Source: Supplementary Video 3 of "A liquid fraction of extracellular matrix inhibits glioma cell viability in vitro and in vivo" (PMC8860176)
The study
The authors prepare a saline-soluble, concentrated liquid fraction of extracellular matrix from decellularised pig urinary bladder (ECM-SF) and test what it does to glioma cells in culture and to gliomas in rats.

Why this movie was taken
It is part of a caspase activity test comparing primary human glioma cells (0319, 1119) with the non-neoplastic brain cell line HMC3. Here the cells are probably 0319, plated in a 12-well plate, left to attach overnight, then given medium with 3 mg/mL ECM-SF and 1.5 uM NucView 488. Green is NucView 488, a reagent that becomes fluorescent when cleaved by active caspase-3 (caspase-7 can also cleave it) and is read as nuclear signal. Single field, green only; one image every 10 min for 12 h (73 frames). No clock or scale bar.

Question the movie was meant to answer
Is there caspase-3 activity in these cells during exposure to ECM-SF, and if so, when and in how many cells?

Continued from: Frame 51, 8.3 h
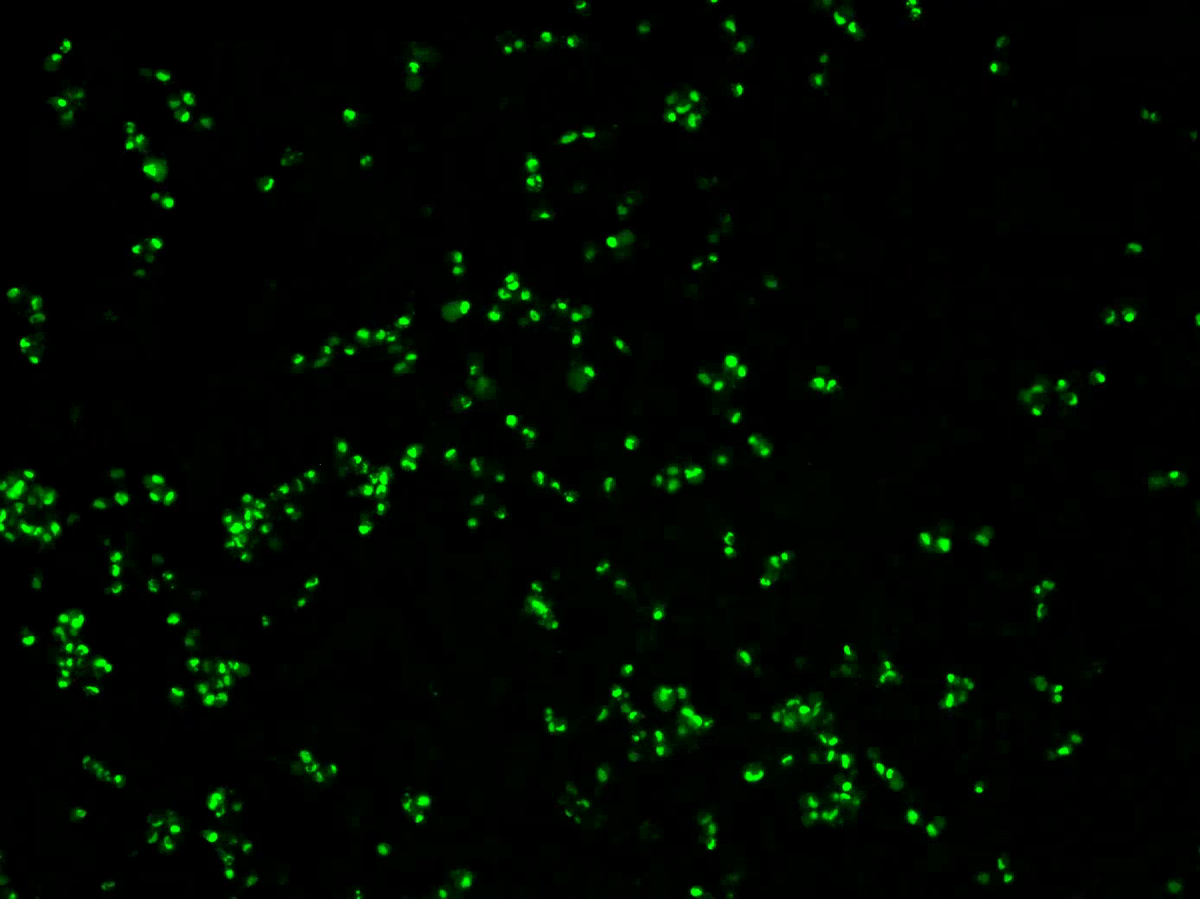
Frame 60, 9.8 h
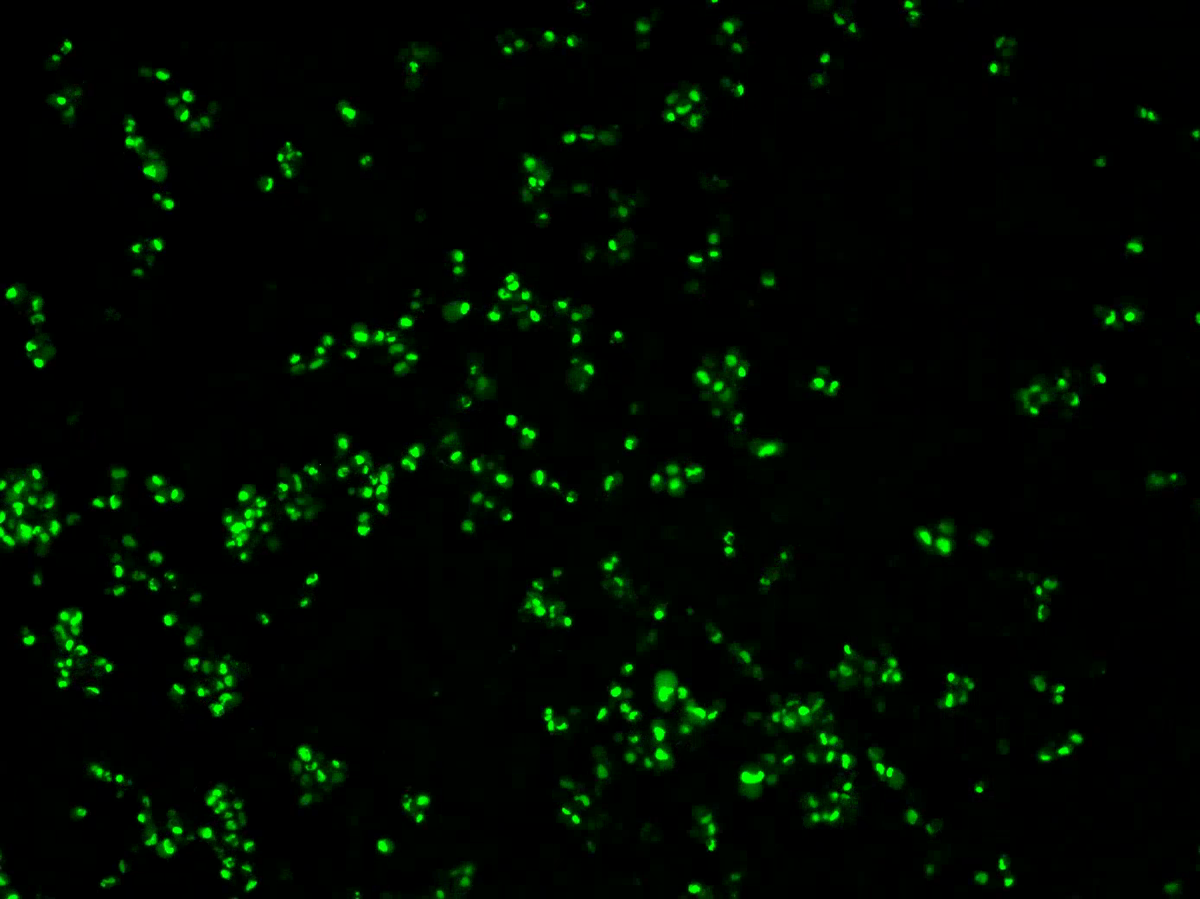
The glioma cells keep activating caspase-3, still mostly by filling in existing groups, while more of the early responders reach late stages of death. A loose group toward the upper left goes from weak specks to a bright NucView-positive cluster by about 9.0 to 9.3 h. The row linking the two left-central clusters thickens into a patch, mostly after 9.3 h, so my suggestion that few unactivated cells remained there was premature.

In the lower centre, one cell keeps an intense crescent while a paler rounded body grows beside it from about 9.0 h, and a neighbour enlarges similarly. The crescent fits chromatin packed against the nuclear edge. The paler body could be a bleb, or swelling as the membrane fails and dye-bound DNA spreads, as in secondary necrosis; a second cell is also possible.

A bright trio right of centre fades from about 9.0 h, probably through DNA breakdown or detachment, so the visible tally now slightly undercounts the cells that activated.

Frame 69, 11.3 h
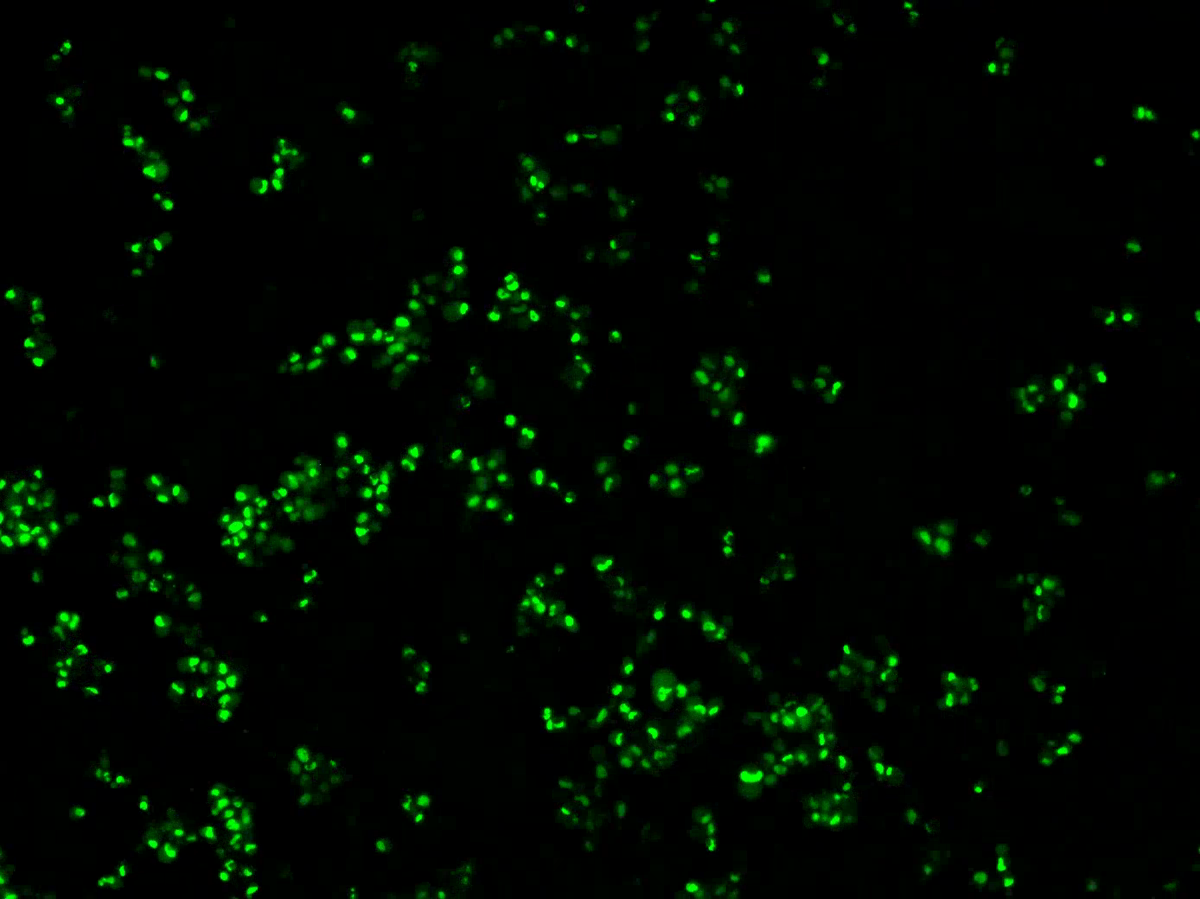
Caspase-3 activation continues more than eleven hours in but is clearly slowing: new NucView signals appear at well under half the rate seen around 6 to 7 h, mostly beside dying neighbours but also in empty-looking ground. In a dark gap left of the lower centre, three compact nuclei and a weaker fourth appear between about 10.5 and 11.3 h. They arise around a faint remnant of a cell that lit up there at about 5.2 h and faded by 7.5 h. The new ones had stayed caspase-negative and invisible until now, so dark areas cannot be read as cell-free, or as places where no cell has died.

The strand above the left-central clusters gains cells toward its upper end, most clearly after about 10.3 h, and the patch linking those clusters grows denser. A short arc above the lower-central group also fills in. Such late onsets probably reflect differences in how long each cell holds out under a shared stress.

Several older groups near the upper centre dim, as expected if DNA is degraded or dye leaks, so the field's total signal no longer rises even though new cells are joining. The lower-central crescent cell keeps its paler body, so any membrane failure there has not dispersed its signal. Without an untreated field, the part due to ECM-SF remains unknown.

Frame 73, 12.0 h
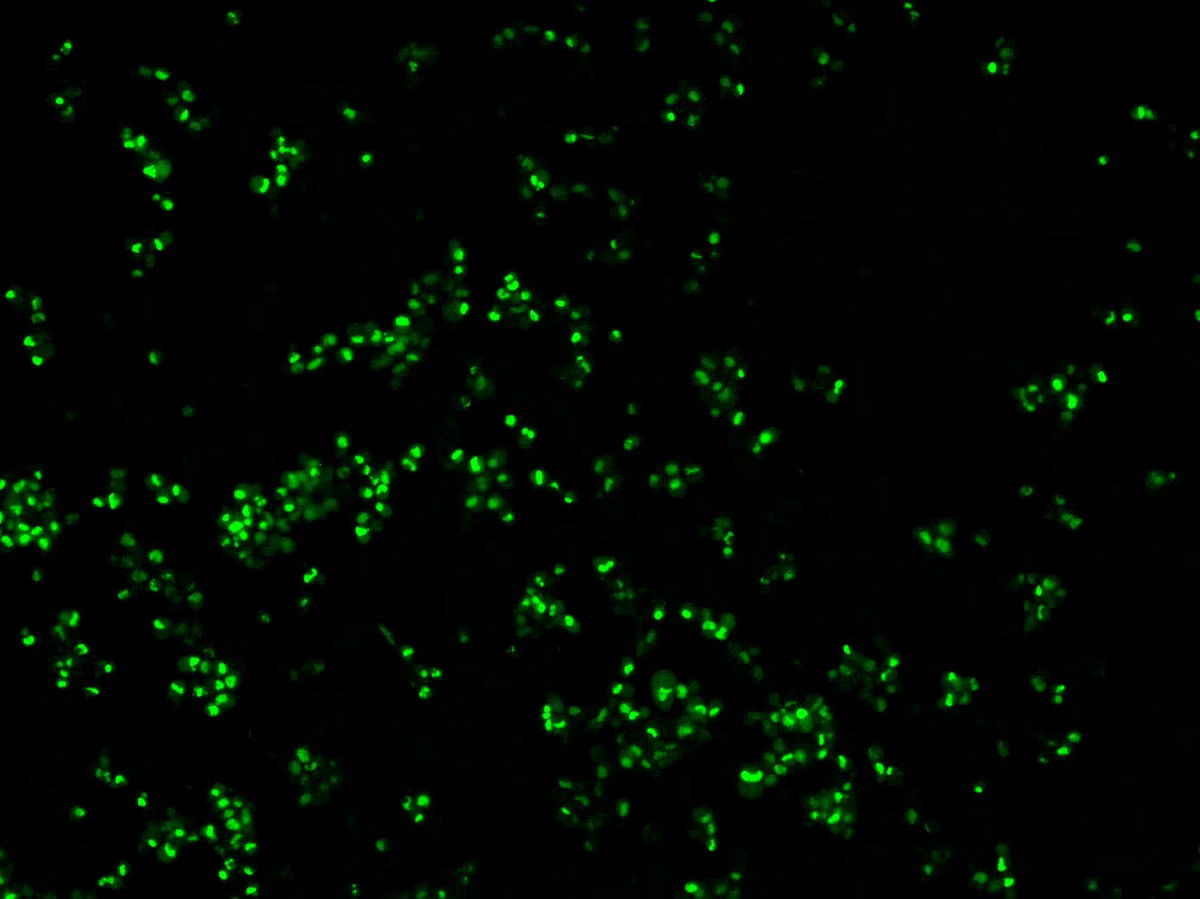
Glioma cells are still entering caspase-3 activation as recording ends at 12 h, so recruitment has slowed without clearly stopping. In the gap left of the lower centre, the small cluster gains another NucView-positive spot. Just above it, a thin, elongated signal appears by about 11.7 h and strengthens. This is probably the nucleus of a still-stretched cell caught before it rounds up and condenses, though dye-bound material in a process would look similar. Farther left, a faint pair emerges from about 11.8 h, and an isolated cell near the upper left edge becomes positive, again revealing cells that had been invisible. The patch linking the left-central clusters also fills in slightly.

Most earlier positives barely change, as expected for dye held on condensed DNA. Over the whole recording, though, many of the earliest responders have lost much of their peak signal, so the dye is not a permanent mark. Over 12 h, caspase-3 activity thus rises from a few cells to many, accelerating after about 2 h, fastest between about 6 and 8 h and slower thereafter. Neither the responding fraction nor ECM-SF's contribution can be determined without a total cell count and an untreated field.

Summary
In these glioma cells (probably line 0319), death signalling converts dormant caspase-3 into an active protease. The enzyme cleaves NucView, and the freed dye binds DNA, so nuclei light up and mostly stay lit for hours even after enzyme activity falls. At 0.0 h only a few weak spots are visible in an out-of-focus frame, possibly cells damaged during plating. Single cells begin activating by about 0.7 to 1.5 h, and the pace quickens between 2.0 and 2.5 h. From 3.8 to 5.3 h discrete signals roughly double and small neighbouring groups light up. One cell goes from barely detectable to bright, compact knots within about half an hour, fitting chromatin condensation. Recruitment is fastest between about 6 and 8 h, when it opens much new ground, and then slows, mostly filling in within or beside groups already positive. Crescents and paler bodies suggest late nuclear breakdown. Many of the earliest signals lose half or more of their peak brightness, probably by DNA degradation, dye leakage or detachment, so total signal stops rising after about 9.8 h while new cells still join at 12.0 h.

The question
The movie answers this partly. Caspase-3-like activity clearly appears during exposure: almost none at 0.0 h, roughly two dozen distinct signals at 2.5 h, rather more than a hundred at 5.3 h, about 440 at 9.8 h and about 500 at 12.0 h. These are rough counts of spots, since fragments and neighbouring cells cannot always be separated. Onset is staggered, beginning around 1 h and accelerating after 2 h, with no definite plateau. The percentage responding is unknown because caspase-negative cells are nearly invisible. NucView cannot distinguish caspase-3 from caspase-7.

The companion recordings give a comparison: HMC3 cells under the same treatment show only a handful of spots at any time, and 1119 glioma cells reach roughly 25 to 30, mostly after 8 h. So ECM-SF medium with NucView does not light every cell type, and the two glioma lines differ greatly in number and timing, although cell densities are not shown. No movie shows untreated glioma cells, so these recordings alone do not prove that ECM-SF causes the activation or that it is tumour-selective. An earlier abstract on a soluble bladder-matrix fraction, with viability normalised to medium alone, reported 17% and 30.5% in two primary glioma cell types after 48 h against 103% and 114% in two non-neoplastic lines (PMC6799788), which supports a treatment effect.

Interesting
First, activation is locally coordinated: cells two to three nuclear widths apart light up at more similar times than chance pairing of the same sites would give, so cell distribution alone does not explain it. The tendency for new positives to arise near old ones is strongest at 3.8 to 5.3 h; the later infilling is about what the cells' positions predict. Shared ancestry, crowding or a local death signal could explain the early pattern; its cause is unknown. Label all nuclei, trace lineages and compare sparse with dense plating, with and without caspase inhibition.

Second, some positives pair an intense knot or crescent with a paler rounded body, seen near the centre at 5.3 h and in the lower centre from about 9.0 h. This may be blebbing, secondary necrosis (in other cells driven partly by caspase-3 cleaving DFNA5/GSDME, PMC5216131) or a second cell; my confidence is low. Test with a membrane-impermeant dye of another colour, a membrane label and higher magnification.

Third, onset varies by more than ten hours, even within one field. In other cells one death ligand, given with cycloheximide, triggers mitochondrial permeabilisation anywhere from 40 min to 8 to 12 h (PMC4461398). Cells here may differ in apoptotic thresholds, cell-cycle stage or exposure; I am confident of the spread, not its source. Test with a cell-cycle reporter, BH3 profiling and matched vehicle controls.

